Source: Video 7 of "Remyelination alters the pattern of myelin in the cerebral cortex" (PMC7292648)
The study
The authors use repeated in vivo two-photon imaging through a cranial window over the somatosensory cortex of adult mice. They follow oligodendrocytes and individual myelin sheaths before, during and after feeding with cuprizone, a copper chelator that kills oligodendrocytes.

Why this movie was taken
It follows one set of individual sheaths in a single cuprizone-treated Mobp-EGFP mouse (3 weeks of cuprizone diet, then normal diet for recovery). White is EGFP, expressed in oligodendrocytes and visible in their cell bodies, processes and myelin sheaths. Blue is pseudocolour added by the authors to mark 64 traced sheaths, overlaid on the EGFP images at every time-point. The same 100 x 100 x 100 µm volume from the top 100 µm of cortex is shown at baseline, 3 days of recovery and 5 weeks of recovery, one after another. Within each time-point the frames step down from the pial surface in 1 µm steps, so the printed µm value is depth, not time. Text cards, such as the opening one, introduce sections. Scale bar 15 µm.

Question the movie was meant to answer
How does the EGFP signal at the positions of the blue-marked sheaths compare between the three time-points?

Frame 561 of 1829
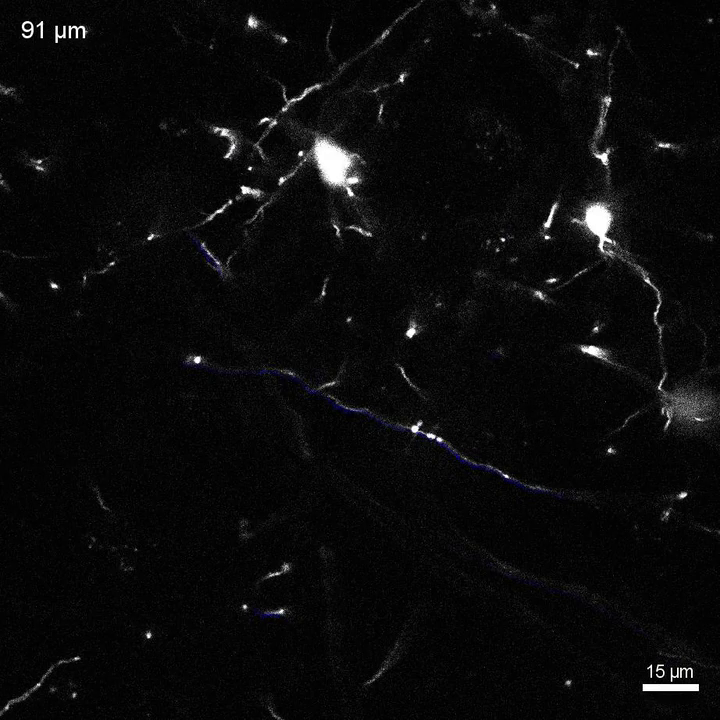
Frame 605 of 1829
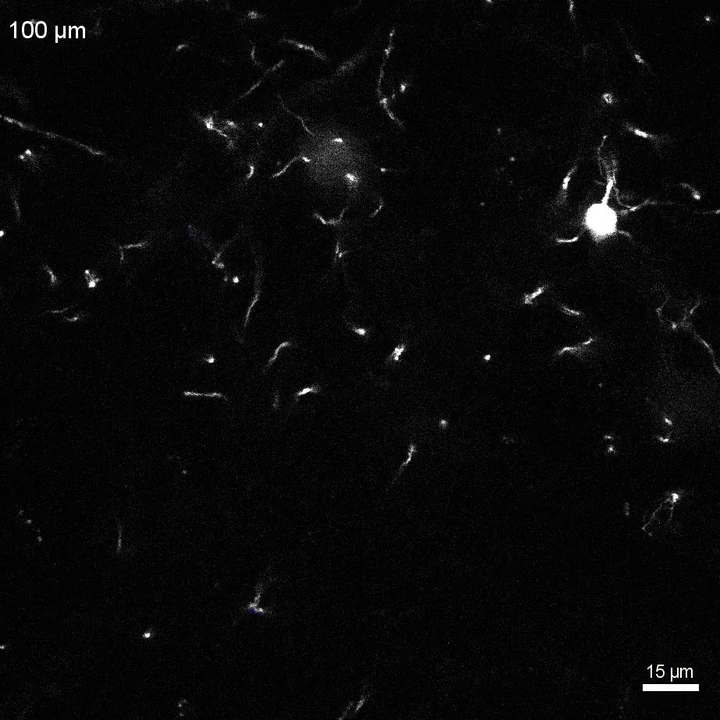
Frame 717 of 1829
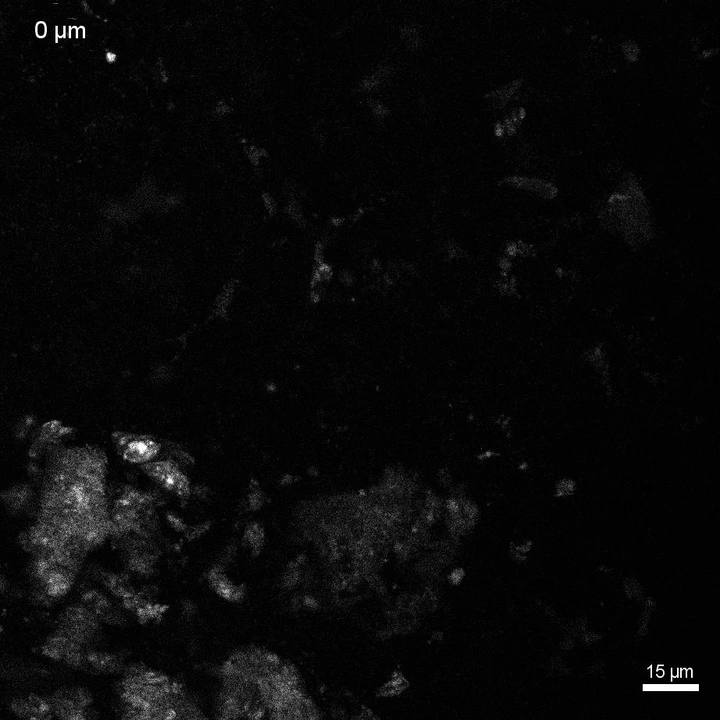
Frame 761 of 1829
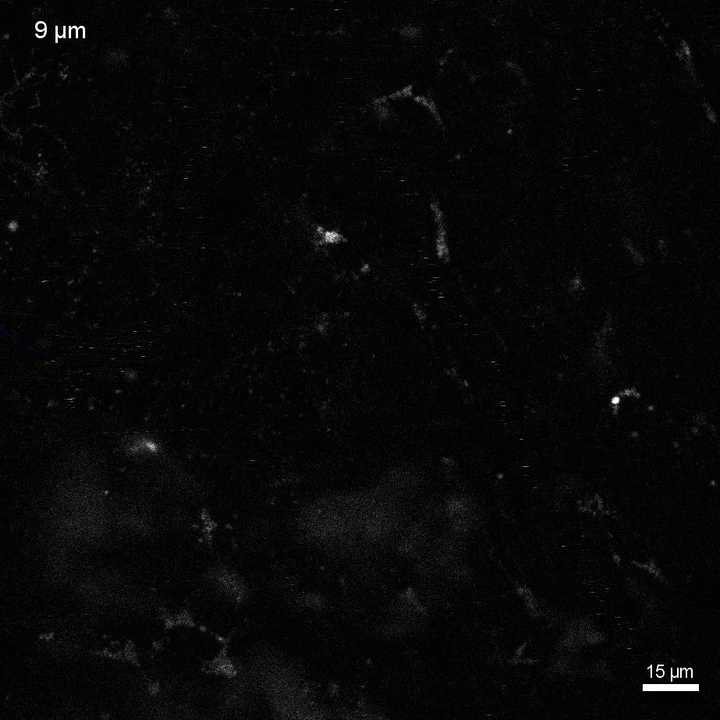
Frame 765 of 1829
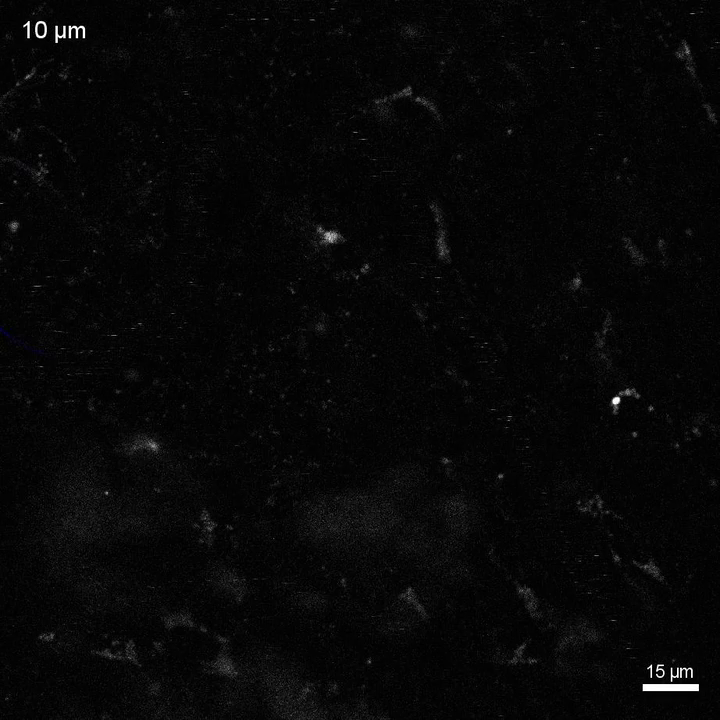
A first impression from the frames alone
One oligodendrocyte soma shrinks to a nearly bare ball at peak loss, and a soma with processes is in the same place at 5 weeks. At baseline (51-61 µm) a normal soma has branched processes. At 3 days recovery (63 µm) a small, round, very bright body occupies the spot with little arbor. At 5 weeks (54-64 µm) a soma is there with fine processes around it. The large neighbouring cell also lines up between the last two volumes, so tissue shift does not explain the match. The simplest reading is an injured survivor that lost and perhaps regrew processes. Alternatives are a condensed corpse that persists for weeks (the 5-week body still looks compact) while other cells' processes pass by, or a new cell in the same spot. Recovery from so condensed a state would be unusual.

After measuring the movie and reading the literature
A shrunken oligodendrocyte probably survives but stays small
In one mouse, one myelin-forming cell shrank to a small ball with faint branches after a toxic diet, and five weeks later a ball of the same size sat in the same spot with bright branches; this is probably one damaged survivor, but the weeks between were not shown.

First, what cannot be shown. No images exist here between 3 days and 5 weeks, nothing labels pre-existing cells, and the one arbor-wide identity test failed: 24 of 51 random points matched as well as the cell did. The claim is about one cell in one mouse.

What is seen is solid. At baseline the soma, about 63 µm deep, is angular and many-branched. At 3 days it is round, its section diameter down from 10.2 to 7.2 µm; at 5 weeks a body lies about 1 µm away laterally and 2 µm in depth. Its mid-section is 478 px, against 477 at 3 days and 989 at baseline. The four other 5-week somata are larger, 9.7-11.7 µm. So the soma never regained size. Of 7 baseline somata thresholded, this is the only one with a soma in place at 5 weeks.

'Nearly bare' is partly display: at higher gain faint processes remain at 3 days. At 5 weeks bright processes meet the soma. Of four traced paths, one repeats closely from baseline to 5 weeks (0.6 µm), two are 2.3 and 5.0 µm apart and one does not match (9.2 µm); two 3-day traces are unreliable. Brightening is uncalibrated, and regrowth cannot be separated from retained processes becoming bright.

Other movies do not repeat the full sequence (0 of 2 independent readable ones). In Video 1, 2 cells that kept thin processes persist and 1 bare ball vanishes. The second 3-day ball in this field is gone by 5 weeks. Videos 5 and 6 are the same data.

The best reading, about 60%, is a shrunken survivor. A persistent corpse (18%) fits the unchanged ball, but branches run into it. A new cell in the same spot (17%) fits the mismatched paths, but needs a tight coincidence or a precursor maturing beside the corpse.

The source paper goes most of the way. Fig 6C draws this volume and counts 11 stable sheaths, defined as connected to the same cell throughout, so surviving supply here was recognised; the owner is not named, and my hand registration cannot assign it. The paper also shows a cell that shrinks, lingers and vanishes, and says survivors added little myelin. PMC11335270, opened, describes survivors with and without internodes. A 2020 paper on surviving oligodendrocytes could not be opened and may hold the same case. What is left as new is small: the persistently small soma of one apparent survivor.

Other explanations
1) Long-lived corpse with other cells' processes passing: about 18%. For: section unchanged from 3 d to 5 wk; soma still a smooth ball. Against: bright processes appear to join the soma in several planes; the paper's slow ball was gone by 3 weeks, 1 of 1 bare ball in the Video 1 crop by 2 weeks.
2) New cell in the same place: about 17%. For: five weeks unseen; 3 of 4 process paths do not closely repeat from baseline; new processes can follow the same axons. Against: rough arithmetic for 5 randomly placed somata gives about 1 in 10,000 for a 2.5 µm match; smaller than its 4 neighbours; Fig 3C shows new cells far from old ones. A precursor maturing beside the corpse would defeat the arithmetic.
3) Misregistration: about 2%. The large neighbour moves only about 1.5 µm laterally and in depth from 3 d to 5 wk. Blue overlay and sheaths are offset by roughly 10 px at 5 wk, too little to explain a false match.
4) Display or gain: contributes to 'nearly bare' and to the brightening, but not to the halved soma section.
The remaining few per cent is unassigned.

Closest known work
PMC7292648 (source, opened in passages): nearest. Same mice and toxin, same volume; survivors, stable sheaths and slow shrink-then-vanish reported. Left as new: one cell whose soma halves in section, stays small for 5 weeks, and has bright processes again.
PMC11335270 (opened in passages): fate-labelled mature oligodendrocytes survive cuprizone; it scores survivors with or without internodes and reports more survivors supporting internodes in corpus callosum after magnetic stimulation. Same: survivors with or without visible myelin. Differs: population labelling, not one cell followed live.
PMC7329620 ('Motor learning promotes remyelination via new and surviving oligodendrocytes', 2020): found in the reference list of PMC11335270; not available to open. By title it is close and may contain this case. Also listed there, titles only, not opened: PMC7612594 (new versus surviving oligodendrocytes) and a 2023 Neuron paper on inefficient remyelination by survivors.
PMC7525521 (abstract only): single-cell ablation then replacement by new cells.

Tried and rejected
3D shell correlation of the arbor: r=0.51 baseline to 5 wk at 10-12 µm, 0 of 33 rotations reached it, but a wrong-cell comparison scored 0.66 at 6-7 µm, and 24 of 51 random points scored as high at 10-12 µm. Not specific; dropped.
Path tracing as proof of identity: only 1 of 4 paths close from baseline to 5 wk; not sufficient.
Matching the field to Video 1 to borrow its intermediate dates: nothing printed, then no trustworthy match. Treated as a different region.
Soma brightness: saturated.
Assigning Fig 6C stable sheaths to this cell: hand registration left residuals up to about 11 px; trace c fits roughly, trace b does not fit well. Ownership not claimed.
Earlier idea that 'replaced' sheaths are misassigned: withdrawn as a claim, kept only as a point to recheck.

